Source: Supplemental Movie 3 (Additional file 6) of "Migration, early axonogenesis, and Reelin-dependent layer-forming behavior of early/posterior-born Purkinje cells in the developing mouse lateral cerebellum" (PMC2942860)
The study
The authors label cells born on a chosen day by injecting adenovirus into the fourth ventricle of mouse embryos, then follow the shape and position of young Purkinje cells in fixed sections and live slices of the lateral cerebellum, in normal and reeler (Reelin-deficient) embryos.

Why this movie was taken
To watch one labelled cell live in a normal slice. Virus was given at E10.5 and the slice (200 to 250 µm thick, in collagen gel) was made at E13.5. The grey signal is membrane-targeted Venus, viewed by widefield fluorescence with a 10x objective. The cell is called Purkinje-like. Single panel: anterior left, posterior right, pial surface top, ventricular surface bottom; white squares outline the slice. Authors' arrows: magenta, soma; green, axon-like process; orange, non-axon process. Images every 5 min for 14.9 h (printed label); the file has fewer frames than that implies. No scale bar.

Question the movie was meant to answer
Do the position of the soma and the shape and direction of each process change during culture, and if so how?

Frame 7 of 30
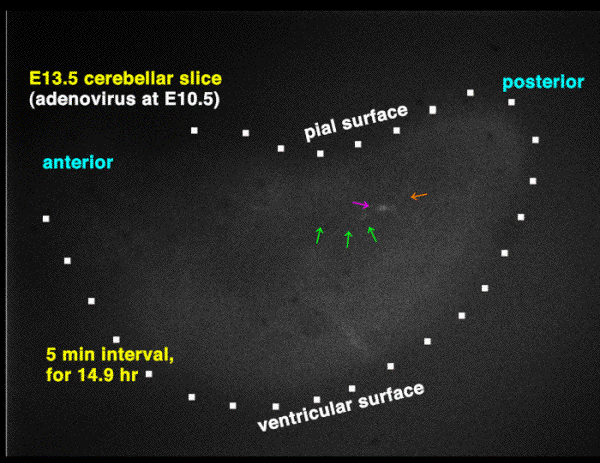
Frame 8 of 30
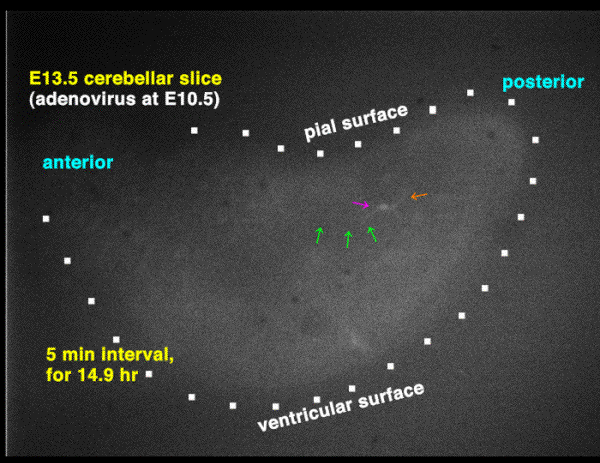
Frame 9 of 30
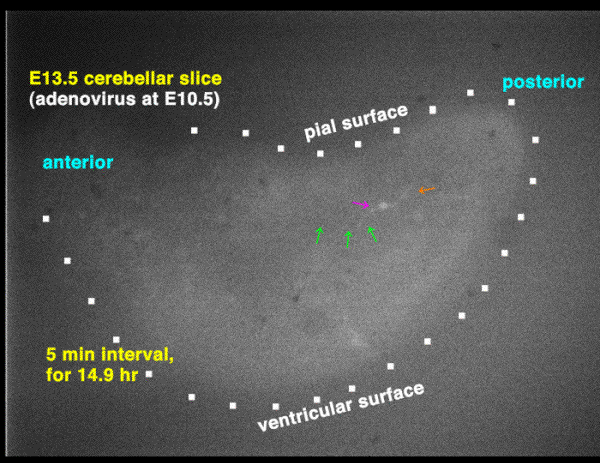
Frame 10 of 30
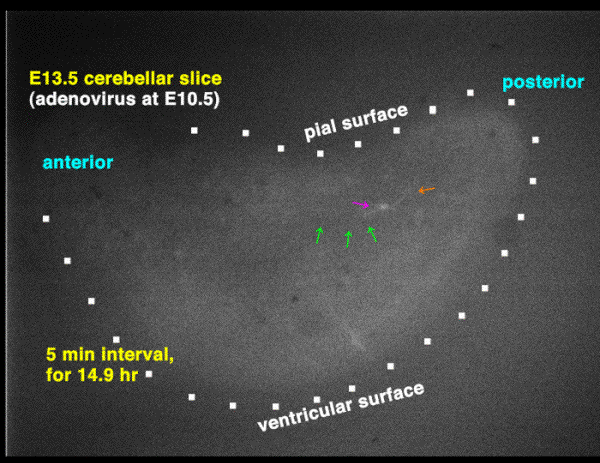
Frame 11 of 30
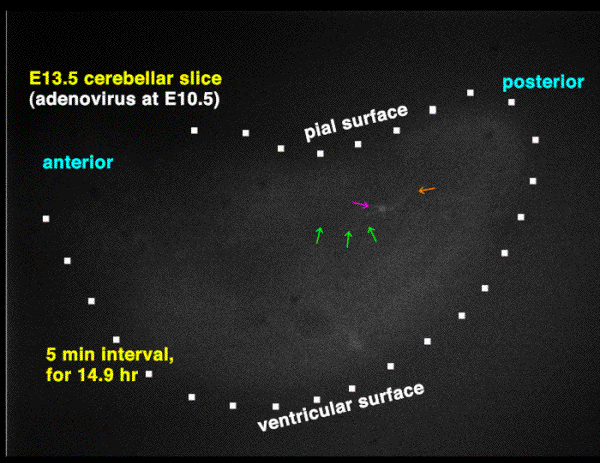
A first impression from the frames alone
The soma travels posteriorly along the pial contour instead of climbing toward the pia. The new process runs almost parallel to the pia in frames 9 to 11 and no process is seen reaching the pia (frames shown). The summary records later soma movement with little change in depth. Purkinje cells are usually described as moving outward from the ventricular zone, so a tangential step directed away from the axon side suggests a second, non-radial phase that could spread or place cells along the anterior-posterior axis. A slice-culture effect, such as flattening or a lost radial scaffold, could produce the same path; the step's role in normal positioning is a guess.

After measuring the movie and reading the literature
Young Purkinje cell slides backwards more than outwards
In one cell in one cultured brain slice, a young nerve cell's body moved about 25-30 µm, mostly backwards along the brain surface, after growing a new branch that turned towards that surface; the authors plotted this path, and whether the cell also came slightly closer to the surface cannot be resolved because the slice itself stretched.

What cannot be tested comes first. This is one cell in one slice. Radial fibres are unlabelled, no reeler movie exists, and neither other movie covers the stage at which these cells change posture. Cause, generality and the path in the embryo remain open.

A young Purkinje-like cell starts out lying along the brain surface, axon forward and a short process behind. The question is whether its body later climbs to the pia or slides posteriorly.

It slides, mostly. The soma is clear in every frame (SNR 12-19), stays near its start until about frame 16, and ends about 20 px posterior and 7 px higher. That direction, 19 deg, is close to the slope of the drawn pial outline, 20-25 deg.

The slice also stretches. Tissue posterior to and below the cell moves the same way (median 5 px, up to 13 px). After correction, 14-20 px of mainly posterior movement remain on every reference. Depth does not survive as cleanly. Against a posterior streak the soma gains 4-6 px towards the pia; against a spot near the pia it loses about 6-7 px. The tracker under-read the soma itself (11 of 19 px), so drift may be larger. 'No climb' therefore means no climb measurable within about 10 µm.

The first reader's picture of a process parallel to the pia does not last. The process turns from -21 to +26 deg before the main soma step and reaches about 50 deg. The body then moves into a process that is turning pialward.

The best reading (about 0.7) is the paper's own posture change with a 'switchback-like' step. Fig. 11D already plots this soma, posterior first and upward later, with a net path parallel to its pial line by my reading. The text calls this movement to the pial side; in this cell the tangential part is the larger, and the pial part is unproven rather than disproved.

A separate phase spreading cells from front to back is weakly supported. The other movies show an anterior and a static soma, and a further E12.5 cell in Additional file 4 also stays put. At E14.5, Purkinje-plate cells stand perpendicular to the pia, and Golgi points pialward in 55% of 78 normal cells but more posteriorly in reeler. Known rostrocaudal rearrangements of Purkinje clusters are later and seen in populations (PMC2242849, PMC7768274).

Verdict: a real, modest movement already plotted in the source paper. What is left is a one-cell measurement of its direction.

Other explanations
1. Slice stretch is the main cause. For: neighbours posterior and ventral move posteriorly (median +5 px; up to +13), and the tracker can under-read drift. Against: 14-20 px remain after correction, the soma step comes after frame 16, and the cell reorients. About 0.18 as main cause; a partial contribution is nearly certain.
2. A distinct anterior-posterior dispersal phase (first reader). For: net angle 19 deg raw against pia 20-25 deg. Against: 1 cell, 0 of 2 other movies, oblique-pial process, and E14.5 Purkinje-plate cells perpendicular to the pia. In Fig. 9E, normal E14.5 Golgi points pialward (XI-I) in 55% of 78 cells and to II-III in 29%; in reeler it is more posterior. A posterior bias is thus stronger without Reelin. About 0.07.
3. Centroid or focus error as the process brightens. For: the process enters the mask at frame 17 (elongation 3.3). Against: the peak pixel moves from 382 to 402 and the authors' arrow moves too. About 0.05.

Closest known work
Nearest: PMC2942860 (source, opened). Same cell, path plotted, switchback named. Left over here: only the measurement, for 1 cell, that the step is mostly tangential and that pial gain is within error.
- PMC2242849 (passages opened): Reelin-receptor-dependent perinatal rostrocaudal dispersal of Purkinje clusters; later stage, fixed tissue, no single-cell tracks.
- PMC7768274 (passages opened): birthdate-tagged clusters separate rostrocaudally by E17.5; population level, later.
- PMC3466444 (passages opened): Reelin-Dab1 links pial process growth and soma orientation in layer 6 neurons; same kind of step, cortex.
Tectal, acoustic and facial switchbacks are known only as cited by the source.

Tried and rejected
- Movement from frame 8: rejected, the soma stays near its start until about frame 16.
- Process staying parallel to the pia: rejected.
- My first claim that net depth is unchanged: narrowed, because the drift test gives either sign.
- My first claim that late frames recover an early deepening: dropped, a few px is below the drift uncertainty.
- Rigid whole-slice drift: rejected, lower and left regions shift 0-2 px but the posterior part stretches.
- Unchained patch matches in a check: many hit the search limit; not used alone.
- Brightness swings (frame mean 28-85): normalised.
- Comparison with radial fibres or reeler: not possible in these movies.

